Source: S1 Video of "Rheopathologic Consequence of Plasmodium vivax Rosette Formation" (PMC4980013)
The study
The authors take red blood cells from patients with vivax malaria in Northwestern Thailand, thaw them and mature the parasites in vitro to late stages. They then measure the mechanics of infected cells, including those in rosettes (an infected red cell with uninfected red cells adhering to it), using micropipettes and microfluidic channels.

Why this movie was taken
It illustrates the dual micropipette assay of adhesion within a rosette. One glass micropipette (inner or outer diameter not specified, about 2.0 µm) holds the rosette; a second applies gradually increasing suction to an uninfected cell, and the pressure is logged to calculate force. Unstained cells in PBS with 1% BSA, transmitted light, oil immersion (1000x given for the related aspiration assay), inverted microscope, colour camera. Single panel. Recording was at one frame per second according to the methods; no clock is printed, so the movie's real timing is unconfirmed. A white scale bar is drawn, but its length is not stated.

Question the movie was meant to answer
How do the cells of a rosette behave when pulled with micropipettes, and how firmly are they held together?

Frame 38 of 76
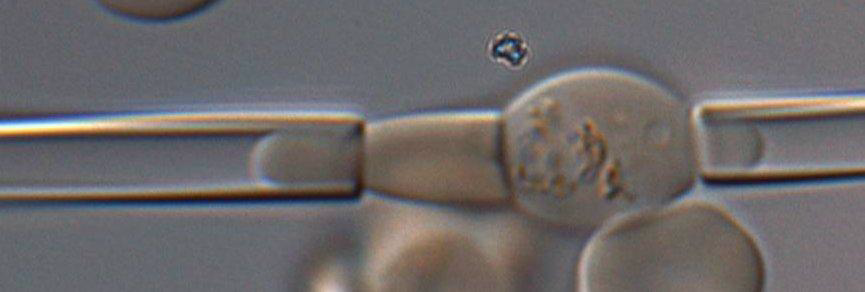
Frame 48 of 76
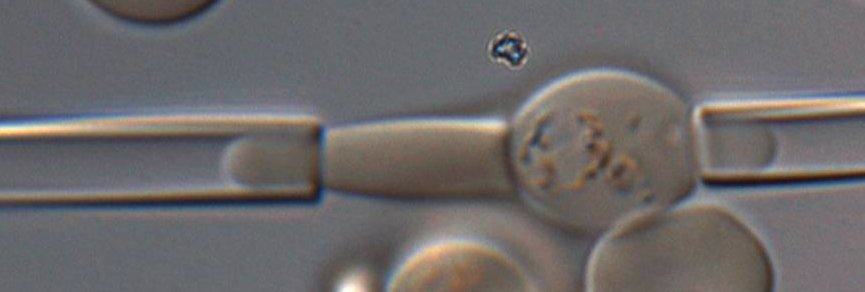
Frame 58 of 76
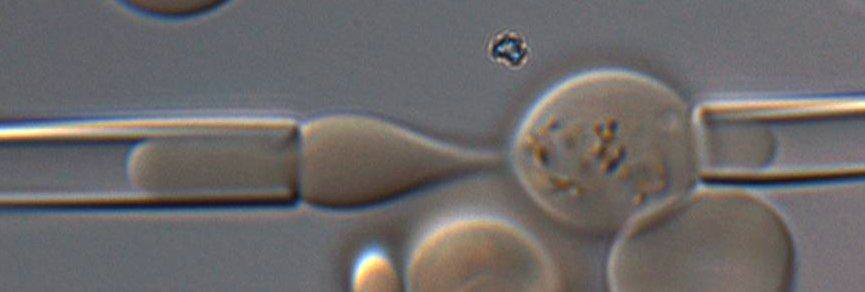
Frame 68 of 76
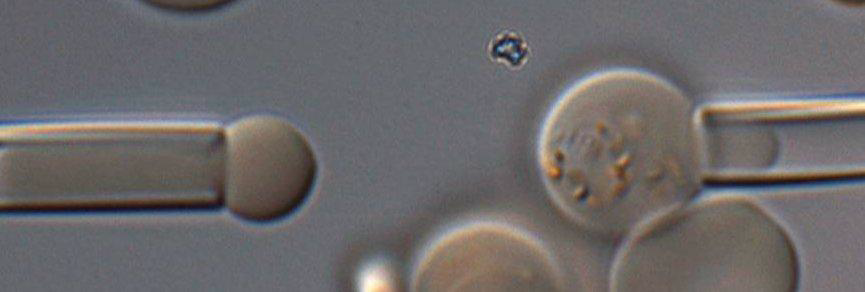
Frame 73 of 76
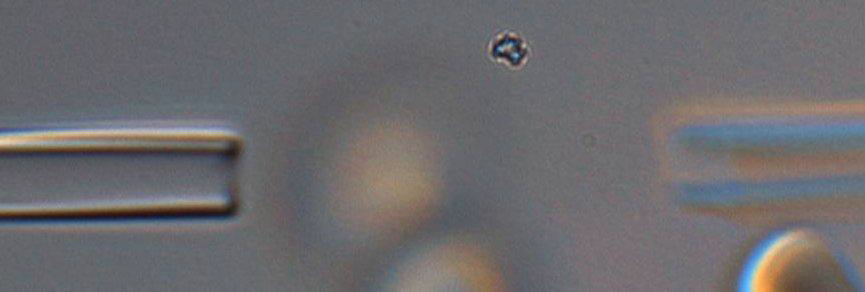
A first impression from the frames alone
A faint gap at the neck tip still transmits force, so an unresolved link may span it. Seen: in the close-ups of frames 54 to 58 a shaded collar separates the partner's foot from the host outline, and by frame 58 the neck fades just before the host edge. The neck keeps its taper and the host remains oval, and both recoil only after separation. Inference: a very small adhesive patch, a sub-resolution membrane tether, or parasite-modified host membrane drawn outward may carry the last load. Established: point-like adhesions can extrude membrane tethers from red cells. Edge shading and defocus could also produce the collar.

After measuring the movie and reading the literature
Dark line at neck is probably an edge
In the one rosette filmed, the shaded gap between the stretched red cell and the infected cell before they part is probably the same dark edge line seen while the two cells were broadly touching, so it is no evidence for an unseen thread, though the last few tenths of a micrometre cannot be resolved.

An uninfected red cell is pulled off a P. vivax-infected host between two pipettes. A shaded collar between the narrowing neck and the host in frames 54-58 was read as a gap carrying the last load through an unresolved link. The tests that would settle this, a focal series, membrane labels and faster imaging, are not available. This is one rosette and one detachment.

The collar is visible, but it is not specific to the neck. A dark band of similar width marks the junction in 19 of 20 measured frames, starting at frame 24 when the cells touch broadly. It is deepest then, over 40 grey levels, and falls to 14 by frame 57. Blur could cause part of that decline, so it does not exclude a small gap, but it shows that a dark line needs no gap. Similar lines lie on the detached cell's free edge and where the host touches a third cell. The relief-like shading, with upper-left edges bright and lower-right edges dark, would produce such lines; this is inferred from appearance.

Some measurements go the other way. The neck's upper edge fades before reaching the host, and the paper's own Fig 2A shows this too. Against a control matched for distance from the host rim, the frame-58 neck is clear to about 11-14 pixels from the rim peak, then ambiguous. If the bar is 5 micrometres, roughly the last 0.3-0.4 micrometre is undecided.

One stated detail is wrong. The host does not wait for separation to recoil: in four outline rows it returns 16-19 of 38-41 pixels while still attached. That fits falling load on the host as contact is lost; no pressure trace was available to check it.

After rupture no thread is seen, but injected test lines show that anything below about a tenth of the neck's contrast would be missed. At one frame per second a brief tether could also escape.

The paper reports force only. Tethers from adhered red cells are reviewed in PMC8228733, and red cell pairs whose contact shrinks while force rises are treated in PMC9763627. What holds here is modest: the neck narrows to about half a micrometre before the cells part, and the collar is most likely edge shading. A tether or drawn-out host membrane remains possible, without positive evidence.

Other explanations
1. Membrane tether across a small real gap, about 15%. For: thin tapered neck, fading end, and red cells adhered at a point are known to form tethers. Against: the band predates the neck; no thread is seen after rupture in frames 61-67 (filtered signal 1.5; frame-58 neck 22.6). Injected lines show that only threads with at least about 10-15% of the neck's contrast would be noticed (2.3-3.0), and a tether broken within 1 s would be missed anyway. 
2. Host membrane drawn out into a cusp, about 10%, overlapping rival 1. For: conical host side in frames 52-56. Against: the whole host is stretched and rounds as the neck thins. The outline-fit test failed and is no evidence either way. 
3. Defocus alone, under 5%: edges stay sharp and mean intensity steady in 54-58; no focal series exists.

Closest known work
PMC4980013 (opened): source; prints the necked stage, no analysis of the junction. 
PMC8228733 (opened, passages), nearest for tethers: review citing Hochmuth et al. on tethers and evaginations from red cells adhered to glass under shear; same physical possibility, but cell-to-glass in flow, not a rosette. 
PMC9763627 (opened, passages), nearest for the supported part: model of red cell pair separation, citing tweezer experiments in which force rises while contact area falls; fibrinogen cross-bridging and uninfected cells. 
PMC11449297 (opened, passages): merozoite-red cell detachment by tweezers, force from red cell elongation; the word search found no tether discussion. 
Nash et al. 1992 (P. falciparum rosette method): not opened, known only through the source. 
Left as new: nothing shown; only the untested possibility of a tether at P. vivax rosette rupture.

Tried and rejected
Ellipse fit for a host cusp: oversized, unstable fits even in free-host frames, not used. Automatic junction finding failed at frame 56 and was redone. My first claim that the neck is visible right up to the host rim used a control not matched for distance from the rim; the matched control narrowed it to about 11-14 px from the rim peak. Thread search after rupture negative, with detection limit about 10-15% of the frame-58 neck contrast. S4 and S5 sampled: no controlled pull. Nine literature searches found no report of a tether at rosette rupture.

